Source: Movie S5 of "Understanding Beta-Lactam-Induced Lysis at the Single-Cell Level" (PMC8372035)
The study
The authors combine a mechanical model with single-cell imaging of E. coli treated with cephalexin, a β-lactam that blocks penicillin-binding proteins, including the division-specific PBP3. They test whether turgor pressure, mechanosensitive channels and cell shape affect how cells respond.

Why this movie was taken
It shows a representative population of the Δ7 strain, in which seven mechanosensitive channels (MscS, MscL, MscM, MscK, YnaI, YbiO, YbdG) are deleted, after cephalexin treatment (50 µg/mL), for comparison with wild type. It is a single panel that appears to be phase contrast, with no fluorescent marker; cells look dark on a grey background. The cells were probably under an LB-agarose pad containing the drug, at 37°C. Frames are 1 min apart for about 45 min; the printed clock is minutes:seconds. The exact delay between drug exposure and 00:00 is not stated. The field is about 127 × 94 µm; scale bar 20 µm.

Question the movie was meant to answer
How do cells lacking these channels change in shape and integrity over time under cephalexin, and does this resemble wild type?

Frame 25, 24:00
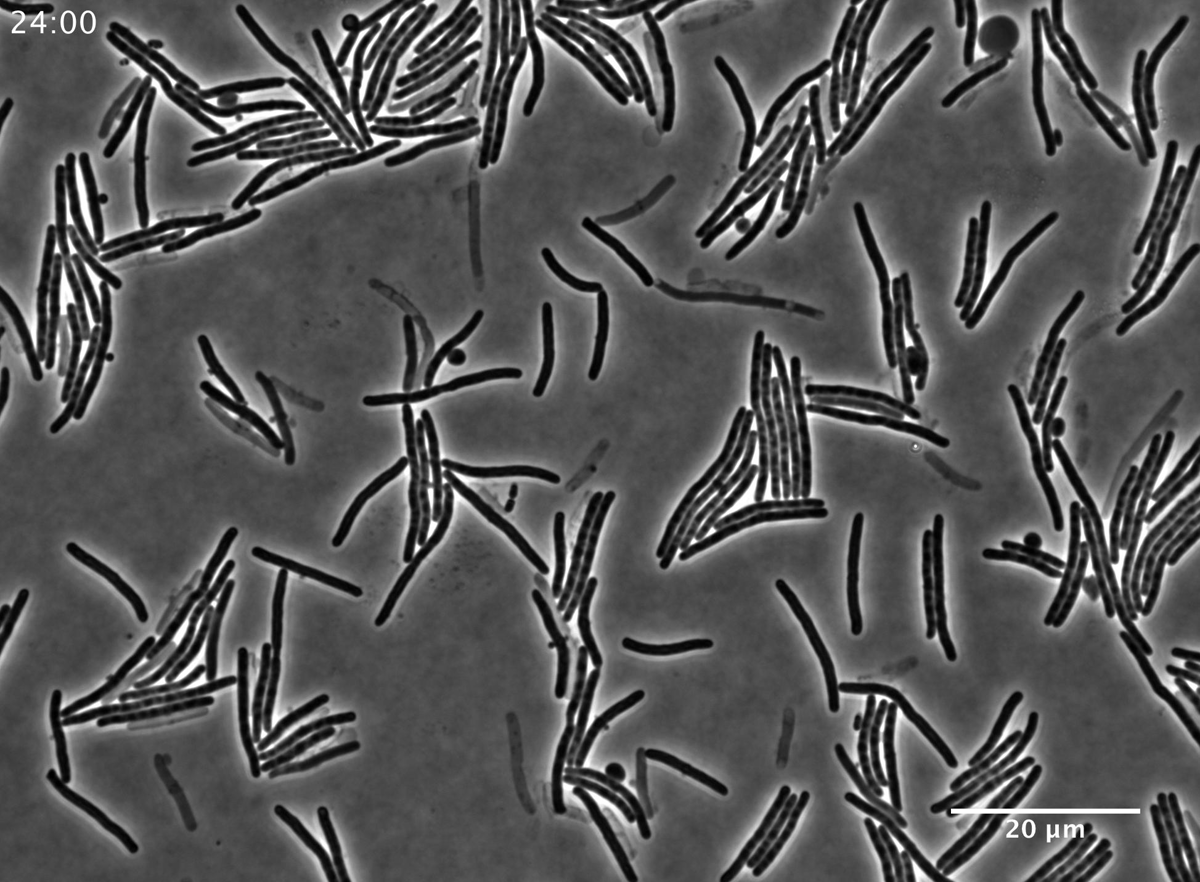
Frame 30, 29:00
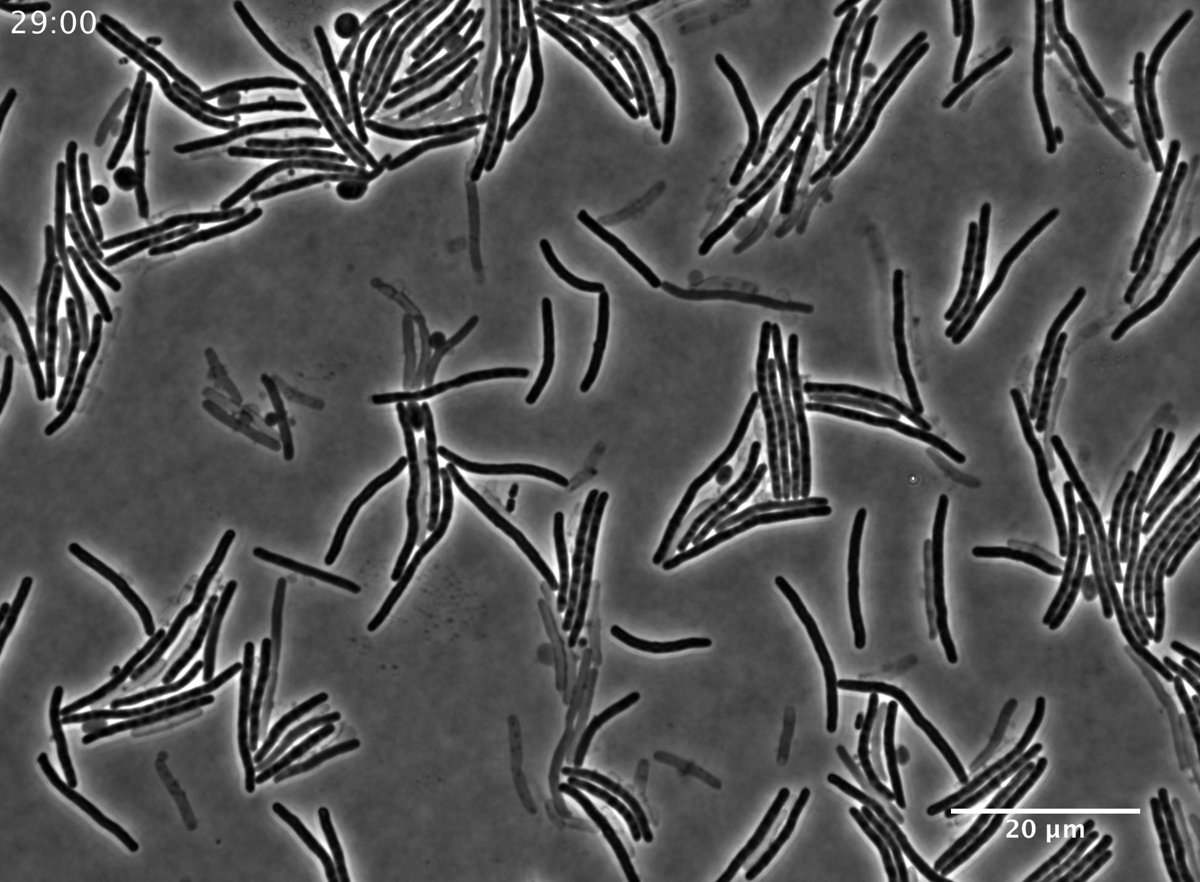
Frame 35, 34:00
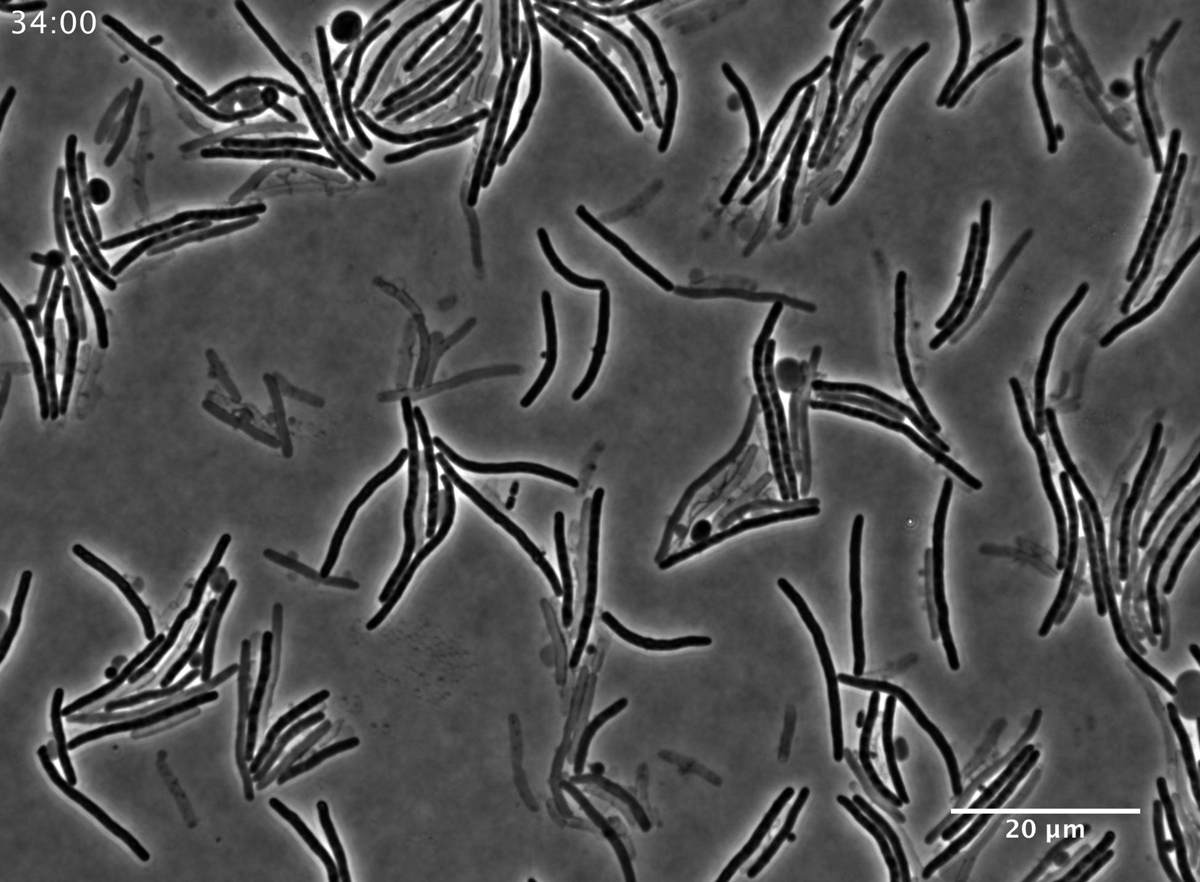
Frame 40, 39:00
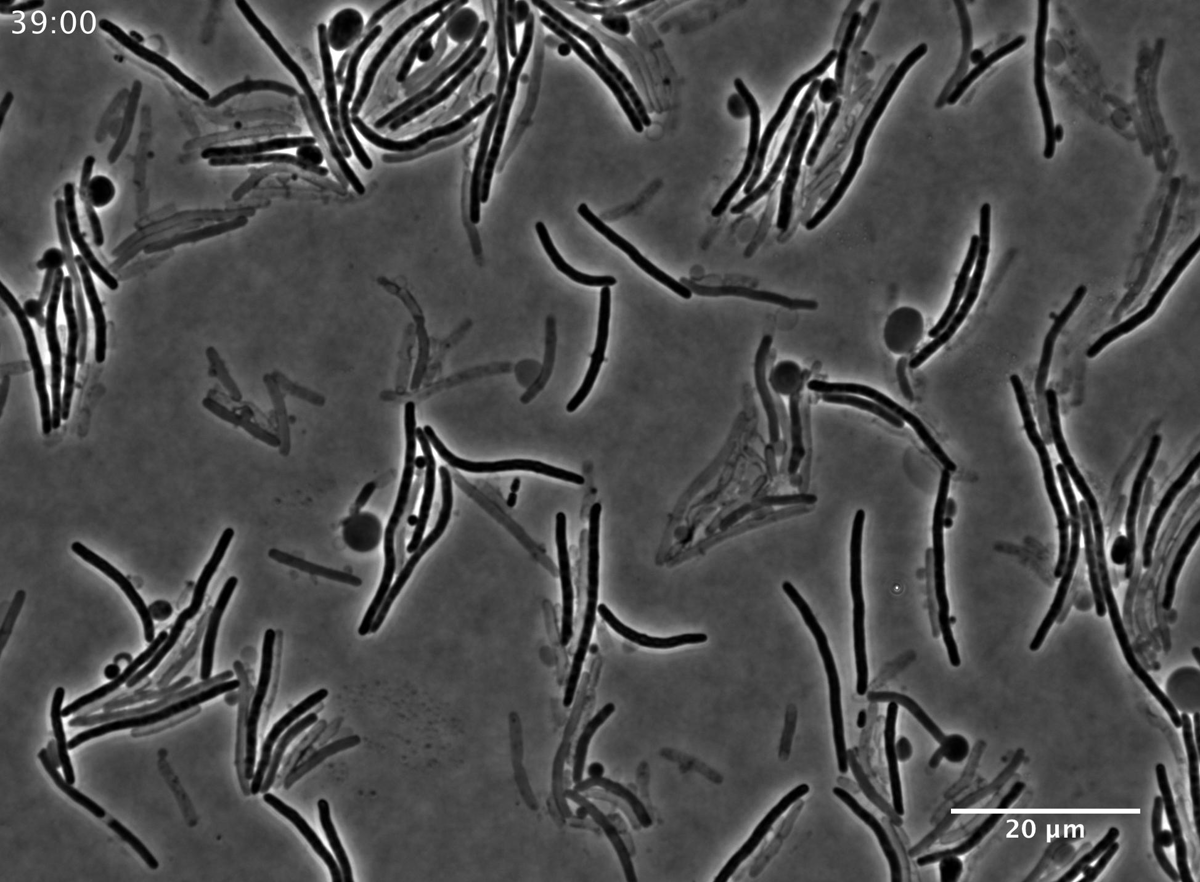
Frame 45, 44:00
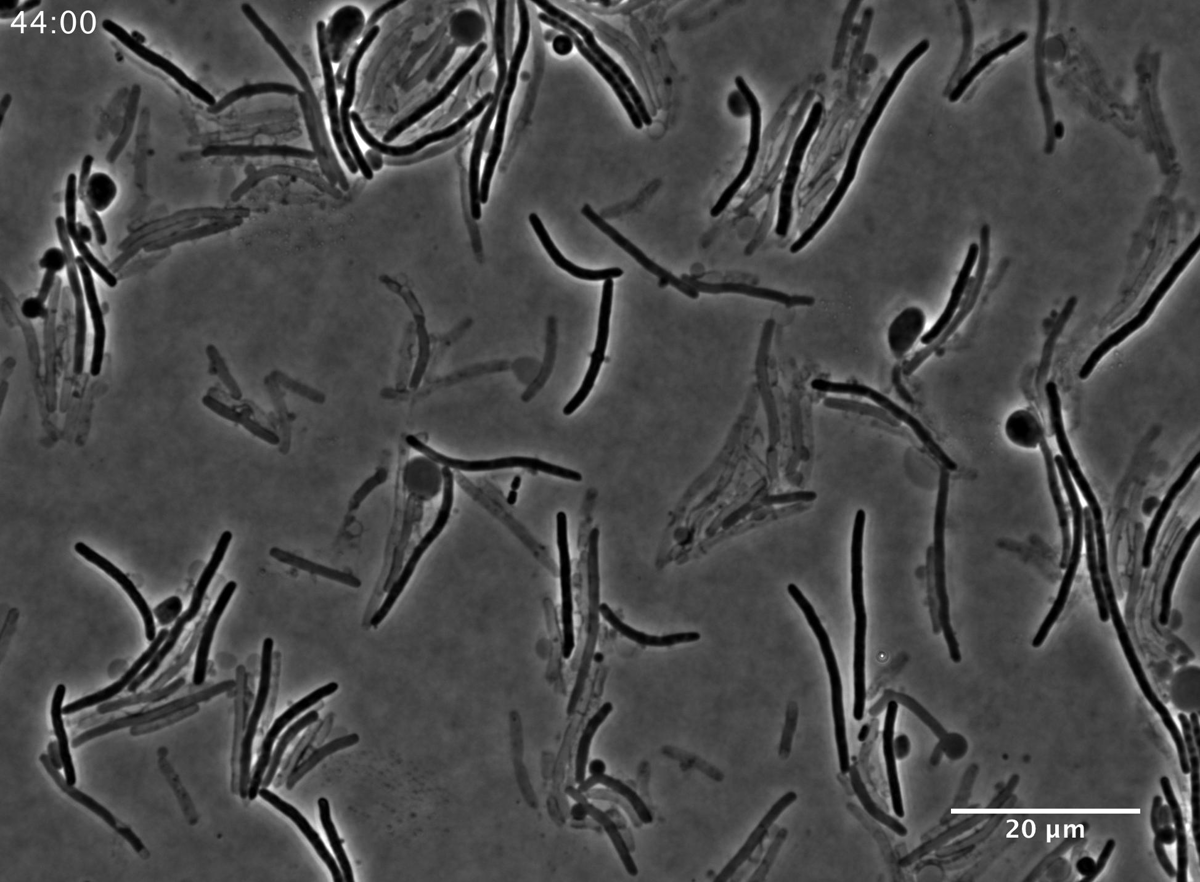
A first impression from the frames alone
A sac stays dense for minutes while the rod attached to it pales, then both settle at the same grey. The frames show a round dark sac from 35:00. The rod pales gradually over about 37:00–39:00 while the sac stays nearly black until 39:00. By 40:00 the sac has dropped to about the rod's grey, and both keep their outlines to 44:00. If sac and rod shared one open cytoplasm, their densities should fall together. One inference is that the neck or a septum separates them, so they leak at different times. Another is that the sac only looks darker because it is thicker, but thickness does not easily explain its sharp later drop at unchanged size. The partial, stable density afterwards suggests a small leak or a resealed membrane rather than a tear.

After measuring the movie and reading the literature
A black sac that was too dark to read
A dying bacterium's bulge seemed to keep its contents while the attached rod faded, but the bulge was too dark in the image to show fading, the cell was swelling, and rod and bulge then lost most of their darkness within the same minute.

What cannot be settled comes first: there is no marker for cytoplasm or membrane, so whether rod and sac stayed connected is inferred, and one-minute frames hide the order of events within a minute.

The cell is a filament of the channel-deficient strain that throws out a sac at a bend between frames 35 and 36. The rod does fade, from 8.7 to 25.4 grey levels by frame 40, while an intact neighbour stays at 2-5. But the sac core reads 0-3, the floor of the display, and cannot report its contents. Nor is its size fixed: it grows from 1.69 to 2.62 µm while the rod shortens from about 19 to about 10 µm.

At first total volume is unchanged, so contents moved into the sac. It then rises about 36%. Dilution to about 0.74 predicts most of the fading: a corrected phase-contrast simulation gives 21-22 at frame 40 against 25 measured. My first simulation had the wrong phase sign and is withdrawn. The corrected one also shows that a sealed sac would look just as black, so its blackness favours neither reading. The small shortfall allows a minor early leak.

Between frames 40 and 41 the sac jumps from 3 to 27 and the rod, in the same frame, makes its largest jump, 25 to 42. The first reader missed the rod's step. In 9 of 9 hand-picked cells, 8 here and 1 in Movie 4, the biggest losses share a frame; one is weak, and in 7 the sac ruptures or vanishes rather than persisting. Movie 2, at 0.8 s sampling, shows the sac going first and the rod draining over the next seconds. So same-minute does not mean simultaneous.

I favour one connected cytoplasm that swelled, diluted and failed once, at about 80%. A neck that closed only in the last minute is not excluded, and the paper's Figure S5B shows that bulges can detach.

The cell is ordinary for its strain: lifetime 2.9 ± 3.4 min and radius 1.10 ± 0.55 µm are plotted in Figure S7, and its volume gain lies in the wild-type tail of S6A. The paper describes swelling then lysis but, in what I read, does not compare rod and bulge greyness.

Left open is whether rod and sac retain different contents afterwards. The sac ends paler than its rod in two other cells, but darker here.

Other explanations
(a) Closed neck or septum, rod and sac leaking at different times (the reader's inference). FOR: Figure S5B shows a bulge can detach and stay dark under flow, so sealing is possible; the sac is unreadable before frame 41. AGAINST: rod shortening with sac growth needs an open path at least while it grows (to about frame 39-40); the main losses share a frame. A neck closing only in the last minute is not excluded. About 8%.
(b) Slow leak from a connected cell, with or without dilution. FOR: rod slightly paler than dilution predicts at frames 39-40. AGAINST: volume gain accounts for most of the paling and the sac keeps growing. About 10%.
(c) Focus or brightness drift. AGAINST: intact neighbour flat at 2-5, background 69-71. Under 2%.
(d) Resealing after frame 41. FOR: stable grey for 4 min. A second cell, (541,368), also keeps partial density but keeps paling (rod 27 to 41, sac 40 to 61). Partial retention is seen; resealing is untested.

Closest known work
Nearest opened: PMC8372035 (source): same bulge growth, swelling, lysis and the wild-type volume distribution; it does not, in passages read, compare rod and bulge density. PMC6650389 (opened, keyword passages): cefsulodin bulges in E. coli with stretched membranes, then lysis; no density comparison found. PMC12081710 (opened, keyword passages): saccharin bulges, then lysis leaving a ghost; different agent. Yao 2012 and Wong and Amir 2019 are cited by the source but were not retrieved, so untested. Ten searches used. What is left as new: only a single-cell rod-fade and volume measurement, which adds no new kind of event.

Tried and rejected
Withdrawn: the a check simulation (wrong phase sign) and its near-match to the sac at frame 41; replaced by checks. Withdrawn: using the sac's blackness as evidence for equal concentration, since a sealed sac clips too. Corrected: the first rod box for the sac at (1116,87) sat on another rod; moved onto the right rod it reads 7 to 43 at the sac's loss. The second box for (357,532) sat on the sac neck, so both readouts there are weak. Rejected: drift, constant sac size. The round-object survey gave 52 tracks including crossings and fragments, so no rate is quoted. The detector failed on Movies 1 and 6.

